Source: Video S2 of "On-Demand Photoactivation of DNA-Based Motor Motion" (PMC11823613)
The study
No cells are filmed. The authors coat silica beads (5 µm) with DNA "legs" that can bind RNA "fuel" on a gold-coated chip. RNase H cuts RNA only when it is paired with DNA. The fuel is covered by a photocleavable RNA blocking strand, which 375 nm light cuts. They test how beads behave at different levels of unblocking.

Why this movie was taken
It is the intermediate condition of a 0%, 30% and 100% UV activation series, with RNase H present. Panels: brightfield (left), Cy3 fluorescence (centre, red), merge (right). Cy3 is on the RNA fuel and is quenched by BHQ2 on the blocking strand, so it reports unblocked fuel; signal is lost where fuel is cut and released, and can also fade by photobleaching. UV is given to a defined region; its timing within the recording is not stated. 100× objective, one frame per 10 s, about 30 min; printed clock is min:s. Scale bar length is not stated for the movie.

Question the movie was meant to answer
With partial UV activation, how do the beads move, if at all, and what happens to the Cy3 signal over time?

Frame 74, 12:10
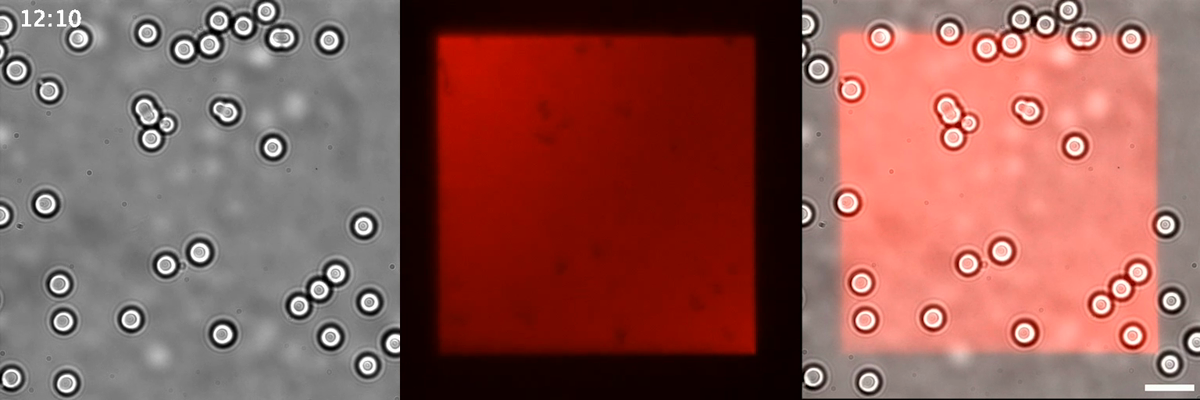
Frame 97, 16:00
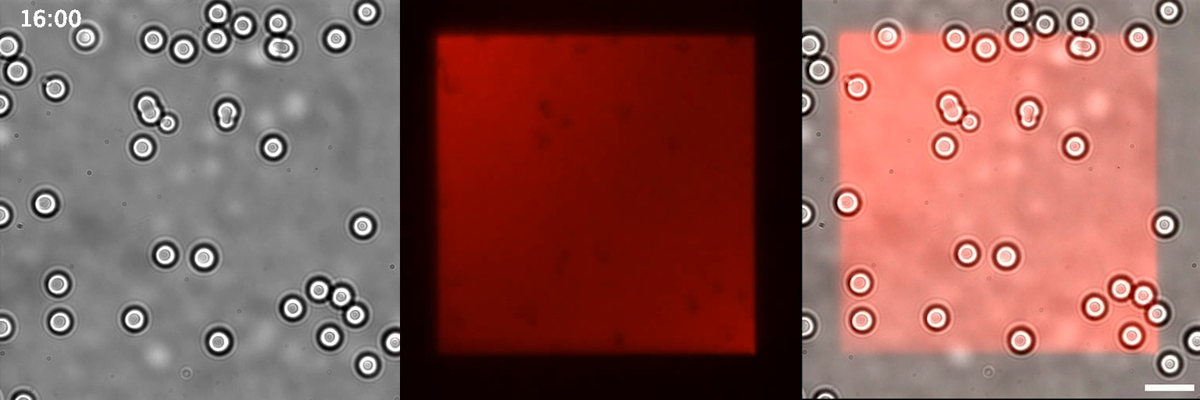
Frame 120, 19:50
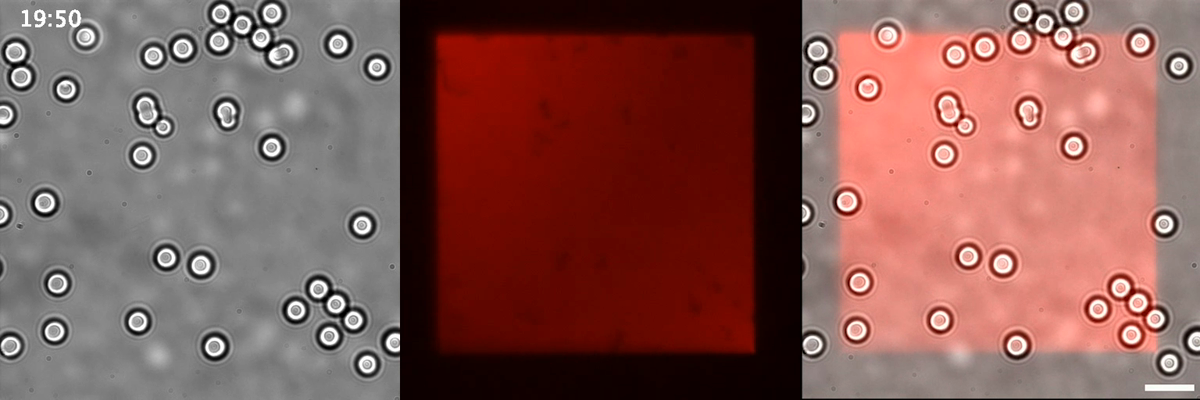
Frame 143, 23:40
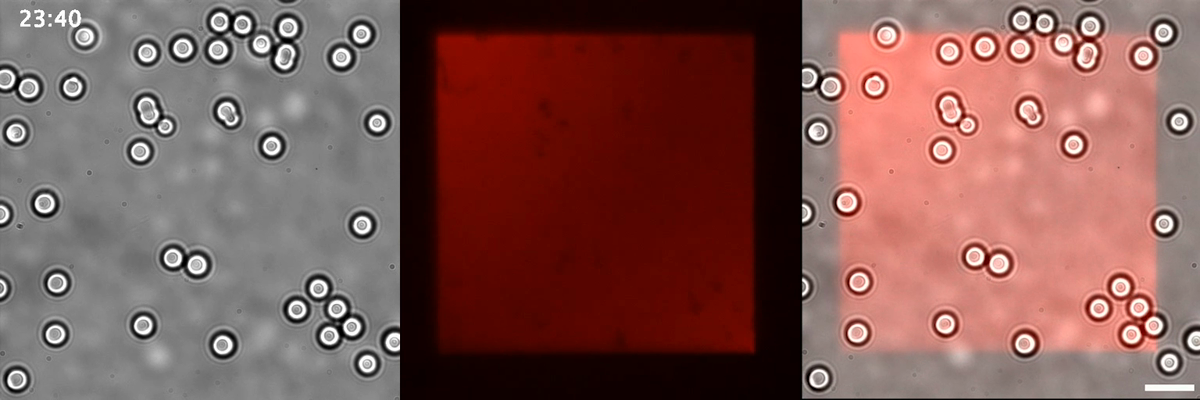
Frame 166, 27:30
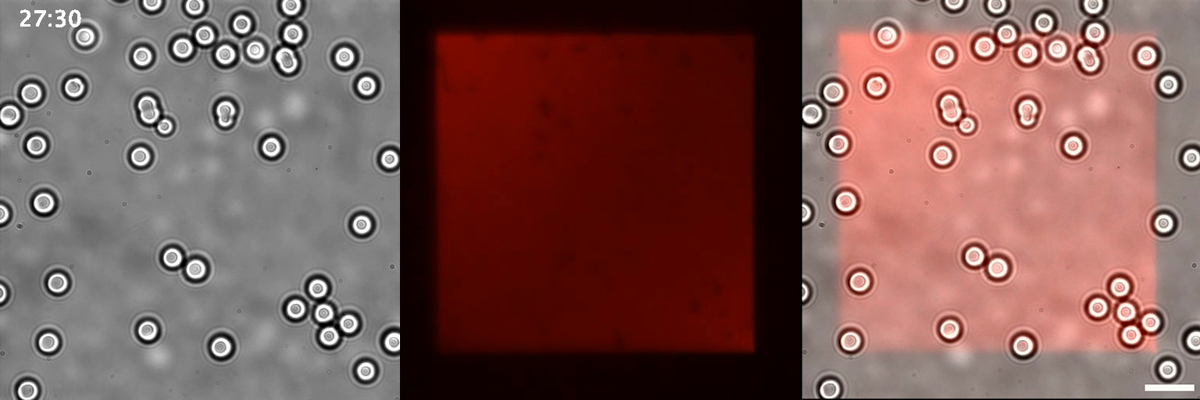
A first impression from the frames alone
The furthest-moving bead travels by sliding around a fixed neighbour. Seen: one bead creeps about a diameter, then freezes at about 11:50. A second bead touches it at its upper right by about 10:10. Over the next 19 min the second bead passes its right side and ends almost directly below it. By eye, the centre-to-centre distance stays near one bead diameter for most of this time. This is the bead with the largest displacement in the square, and it leaves no detectable Cy3 loss. Inference: bead–bead contact may guide its travel more than fuel cutting does. It may be pushed down by weak flow or tilt and deflected by the fixed neighbour, or it may stick to that neighbour. It curls back underneath instead of continuing straight down, which hints at adhesion, but beads below also form a pocket it could fall into. If so, net displacement overstates motor activity in crowded regions.

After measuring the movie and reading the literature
Drifting bead slides around a stuck bead
In a partly switched-on sample, one DNA-coated bead creeps about 10 µm around a stuck neighbour and leaves no lasting mark of fuel cutting; weak downward drift into a pocket of crowded beads is the likeliest cause, though some sticking between beads may help.

The beads are 5 µm silica spheres whose DNA legs grip a fuel surface that is only partly unblocked, and most stall. One bead in the lower right (M) crosses 13 µm in 30 min. The first reader proposed that it slides around a fixed neighbour (N) instead of being driven by fuel cutting. The cause cannot be settled from one event without reversed tilt, lower density or marked beads.

The geometry is real. From 11:50 to the end, in all 108 frames, the centres stay 24.7 ± 1.0 px apart, one bead diameter, while the bearing swings by about 120°. N is as still as a stuck bead. Lasting contact begins about 100 s later than stated, and about 40% of M's net displacement comes before it. A bead entering from outside travels further on a curved path before touching anything, so a neighbour is not needed for a long curved path.

M leaves no lasting Cy3 loss at 0 of 10 vacated places, several occupied for minutes. Of nine other in-square beads, eight leave some. M therefore shows no measurable fuel consumption, though sparse cutting could be missed. The Cy3 beneath M dims by about 10% and recovers when it leaves; why is unknown.

Beads outside the square drift downward at 3 px/min while fixed specks stay put. The paper attributes such collective travel to slight tilt. In 7 of 8 slides at 30% the mobile bead moved with the drift. M meets another bead coming from the right and ends among N and two stalled beads. In simulation, no run without drift made the swing (0 of 3,600), and the other beads are needed to reach the real end point. But drift with hard contact gave the full swing with near-unbroken contact in only 14 of 600 runs at the fastest drift and none at slower drift; attraction raised this to 64 of 600. So sticking may contribute. It was not measured, and M was hemmed in almost as soon as it passed N's side.

The wider warning fails. Touching beads moved less than free beads at 30% and equally at 100%; contact did not predict net displacement. Large swings recur at 100% (8 of 58 episodes); 0 of 3 at 0% is too few to judge.

Figure 3a already plots this trajectory without remark on contact. DNA-bound particles rolling round a fixed particle are known. What remains is modest: in this sample, the longest in-square trajectory among fully tracked beads may not report motor activity.

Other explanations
1. Reversible bead-bead adhesion is needed as well as drift. About 27%. For: every simulated drift setting that gives the full swing does better with attraction; contact is unbroken; pause and jump; close pairs enriched at 30% and 100%, not at 0%. Against: M is hemmed in by bead 53 almost as soon as it passes N's right side, so trapping and sticking cannot be separated; the pair comparison is confounded by focus, density and stalling; surface tethering could cause the same pauses. Adhesion without drift: 0 of 3,600 runs.

2. Active motor deflected by N. About 10%. For: the paper reports active spells at 30%; M's alpha is 1.21. Against: 0 of 10 vacated places with loss, while 8 of 9 other beads show some. Sparse cutting below about 1.5% noise is not excluded, and drift alone raises alpha (bead 53, 1.50).

3. Tracking or optical artefact. About 2%. Ring overlap may shift centres slightly; the turn is plain by eye.

4. Stage drift. About 1%. N and stuck beads hold still to about 0.6 px.

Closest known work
PMC4490366 (opened, passages), nearest: a 1 µm DNA-coated particle rolls and diffuses around an immobilised 2 µm particle bound by complementary DNA. Same geometry; there the binding is designed, with no drift, neighbours or fuel surface. What is left as new is only this case in an RNA-fuelled motor assay, where such a path enters the trajectory set.

PMC11823613 (source, opened): same trajectory plotted, tilt bias acknowledged, contact not discussed.

PMC11273449 Rolosense (opened, passages): 5 µm DNA motors scored by net displacement, with drift correction; no contact effect found in passages read.

PMC10891099 Lawnmower (opened, passages): burnt-bridge motor; drift subtracted using immotile particles; no neighbour sliding found in passages read.

PMC4748132, PMC6336149 (abstracts only): active colloids and circle swimmers follow obstacle edges; these are self-propelled.

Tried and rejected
- Contact inflating displacement in general: measured and not supported.
- First simulation, 25 runs per setting: replaced by 300 runs per setting. It had shown no hard-contact run with the full swing; the larger run shows a few.
- First Cy3 flattening was spoiled near the square edge; a second map had swapped axes, so its values are discarded.
- Pair enrichment at contact: not used as proof of adhesion; focus differs (bright-ring radius 6.0 against 6.75-7.0 px).
- The 100% Spearman test returned NaN. The 0% movie's brightness shifts, so only 125 frames were tracked.
- Rolling against sliding cannot be told without marks on the beads.

